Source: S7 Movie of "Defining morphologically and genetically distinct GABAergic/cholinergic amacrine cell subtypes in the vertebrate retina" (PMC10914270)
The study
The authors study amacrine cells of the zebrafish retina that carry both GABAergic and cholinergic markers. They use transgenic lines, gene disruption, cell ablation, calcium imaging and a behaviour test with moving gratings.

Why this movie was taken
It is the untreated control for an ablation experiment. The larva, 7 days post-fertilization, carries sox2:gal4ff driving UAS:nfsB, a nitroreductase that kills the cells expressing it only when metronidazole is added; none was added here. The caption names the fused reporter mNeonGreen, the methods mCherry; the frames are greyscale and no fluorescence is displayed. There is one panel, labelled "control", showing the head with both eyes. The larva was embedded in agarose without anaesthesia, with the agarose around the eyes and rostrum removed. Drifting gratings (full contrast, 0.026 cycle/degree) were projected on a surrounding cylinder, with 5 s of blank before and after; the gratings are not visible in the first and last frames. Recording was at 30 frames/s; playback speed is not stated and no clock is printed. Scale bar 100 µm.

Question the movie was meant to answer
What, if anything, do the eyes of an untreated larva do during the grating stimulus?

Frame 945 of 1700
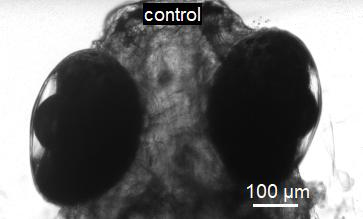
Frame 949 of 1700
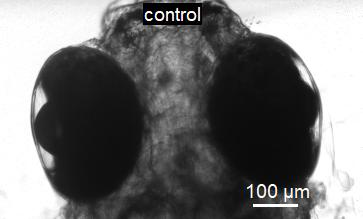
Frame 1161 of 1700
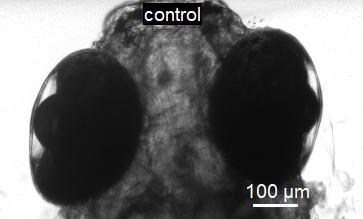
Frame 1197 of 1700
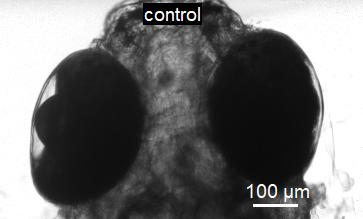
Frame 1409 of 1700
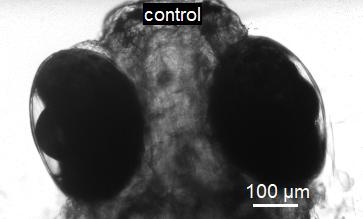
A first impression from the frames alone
A reset that moves the eye away from centre, timed with a strong head movement. Seen: from about 1160 the first eye turns tailward by only about 11°. It then flicks back by about 11° to the eccentric snoutward position where that slow phase began (its angle at 1197 closely matches 1161). The partner turns by only about 2°, as far as its angle can be judged, while the whole head is displaced. Known: a nystagmus fast phase normally recovers range as the eye becomes eccentric. Inference: this eye was still on the snout side, so it did not need recentring. The earlier head-coupled reset (about 766) also overshot: the first eye turned 24° after a slow turn of about 16-17°. These two fast phases may be gaze shifts tied to an attempted body turn that share the polarity of resets, rather than ordinary resets. The later 31° slow turn may have been possible partly because this movement restored range.

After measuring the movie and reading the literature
Eye flick near centre coincides with body jerk
Once in this movie, about 35 frames after the slow eye movement reversed, a fish larva jerked its head and flicked its eyes from near the middle to one side; linked eye and body movements are already described in larvae, and one event cannot show a new kind of eye reset.

A larva watching moving stripes lets its eyes drift with them, then flicks them back. Near frame 1195 one flick came early and together with a jerk of the head. The tests that would settle its cause cannot be run: the tail is out of view, the jerk's side is lost in one blurred exposure, and only every third frame is kept.

The observation holds. The first eye drifted from +7.5° to -4.1° and flicked 12.6° to +8.5°; its partner flicked 3.5°. The head was back within 0.2° at 1198. Conjugate gaze stood at its pre-stimulus centre (-5.1° against -5.0°) and moved about 8° off it, the least eccentric start of 9 fast phases. Whether the first eye alone was still 'snout-side' depends on the chosen centre. The reader's second example, 766, is 1 of 2 jerks and fails: conjugately it matches the resets at 622 and 700.

The missing context is the stimulus. Stripes reverse every 10 s (Fig 5M), and slow phases turn over near 1157. The drift at 1160 therefore begins a new block with the first eye near its snoutward limit.

Are jerks and eye flicks linked? In sharp frames only, 4 of 8 jerks in four movies left a lasting conjugate rotation of at least 5.5° (chance p 0.006; 3 of 6, p 0.025, without the noisy S4). But 4 of 8 did not, including all 3 in S6, and the S4 event runs with the slow direction. So coupling is above chance in this small sample and not obligatory; jerks alone need not turn the eyes.

Are jerk-linked flicks less dependent on eye position? Not shown. Four coupled starts against 35 uncoupled give p 0.22 or 0.12, and end positions do not differ. In the reader's favour, by mid-range none of 35 uncoupled resets started as early as 1192. Against it, the jerk-free flick at 250 started 4.0° past rest and ended 11.6° beyond; five jerk-free S5 resets started within 3.3° of rest, although 3.8-8.3° past mid-range.

My best reading, about 50%, is a saccade accompanying an attempted swim or turn; an ordinary early quick phase remains close behind. The kind is known: larvae in agarose align attempted turns with gaze (PMC5608914), and tethered and free larvae pair swims with saccades ending off centre, unlike recentring optokinetic fast phases (PMC7618497). The source paper counts saccades and mentions no body movement in the passages read. What is left is one event soon after a reversal, in one fish.

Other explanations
1) Ordinary early quick phase, with the jerk coincident or a mere trigger (about 37%). For: the movie's first fast phase (250, no jerk) started 4.0° past rest and ended 11.6° beyond it; five jerk-free S5 resets started within 3.3° of rest. Against: S5's rest is a poor centre, since a spontaneous saccade at frames 58-70 moved the eyes from about +15° to -4°; by mid-range those same five started 3.8-8.3° past centre. 
2) Compensatory saccade opposing a body rotation (about 9%): such small saccades are published; jerk side unknown, so untested. 
3) Mechanical displacement or tracking artefact (about 4%). Against: the angle persists in sharp frames with the head back in place; 4 of 8 jerks leave no lasting rotation. For caution: blur does corrupt angles. My first event list counted S6 283 and 1114 as coupled resets; sharp frames withdraw both (S6 1129 follows a jerk-free saccade that began at 1117-1120). 
4) An added convergent component (difference between eyes 11.0° and 9.1°, against -2.7 to +6.2° in the 7 uncoupled events of this movie): 2 events in one fish, not established elsewhere.

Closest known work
PMC7618497 (opened), nearest: tethered and free 6-7 dpf larvae, drifting gratings included. Conjugate saccades usually accompany swims; turns go with same-side conjugate saccades (86.2% of body turns over 10°) that end displaced beyond primary position (88.7% match turn direction); grating-evoked saccades without swims are described as recentring fast phases. Same: off-centre saccade with body movement. Differs: tails and turns were measured; passages read do not isolate saccades just after a reversal. 
PMC5608914 (opened): larvae partly restrained in agarose; over 85% of attempted turns point along gaze, 60.2% within 1 s after a same-side saccade; no visual cue in that experiment. 
PMC5050213 and PMC8209155 (abstracts only): unequal and monocular saccades in larvae. 
LEFT AS NEW: only the timing of one event soon after reversal, starting at conjugate centre.

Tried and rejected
Ellipse-moment angles: masks merged with neck and text; replaced by rigid registration. First coincidence tests used a selected jerk list (5 of 7, p 0.003) or a uniform list with blurred frames allowed (7 of 8 at threshold 0.08); both inflated by blur and replaced by the sharp-frame test, 4 of 8. A start-position difference in a check (mid-range p 0.036 with S4, 0.061 without) vanished once blur-made events were removed. Turn side from blurred frames: not interpretable. Phase-correlation sign (opposite at 766 and 1195): one sample of a fast movement, not used. Beating-field shift: two searches found no zebrafish paper. Statistics treat events as independent although there is one fish per movie.

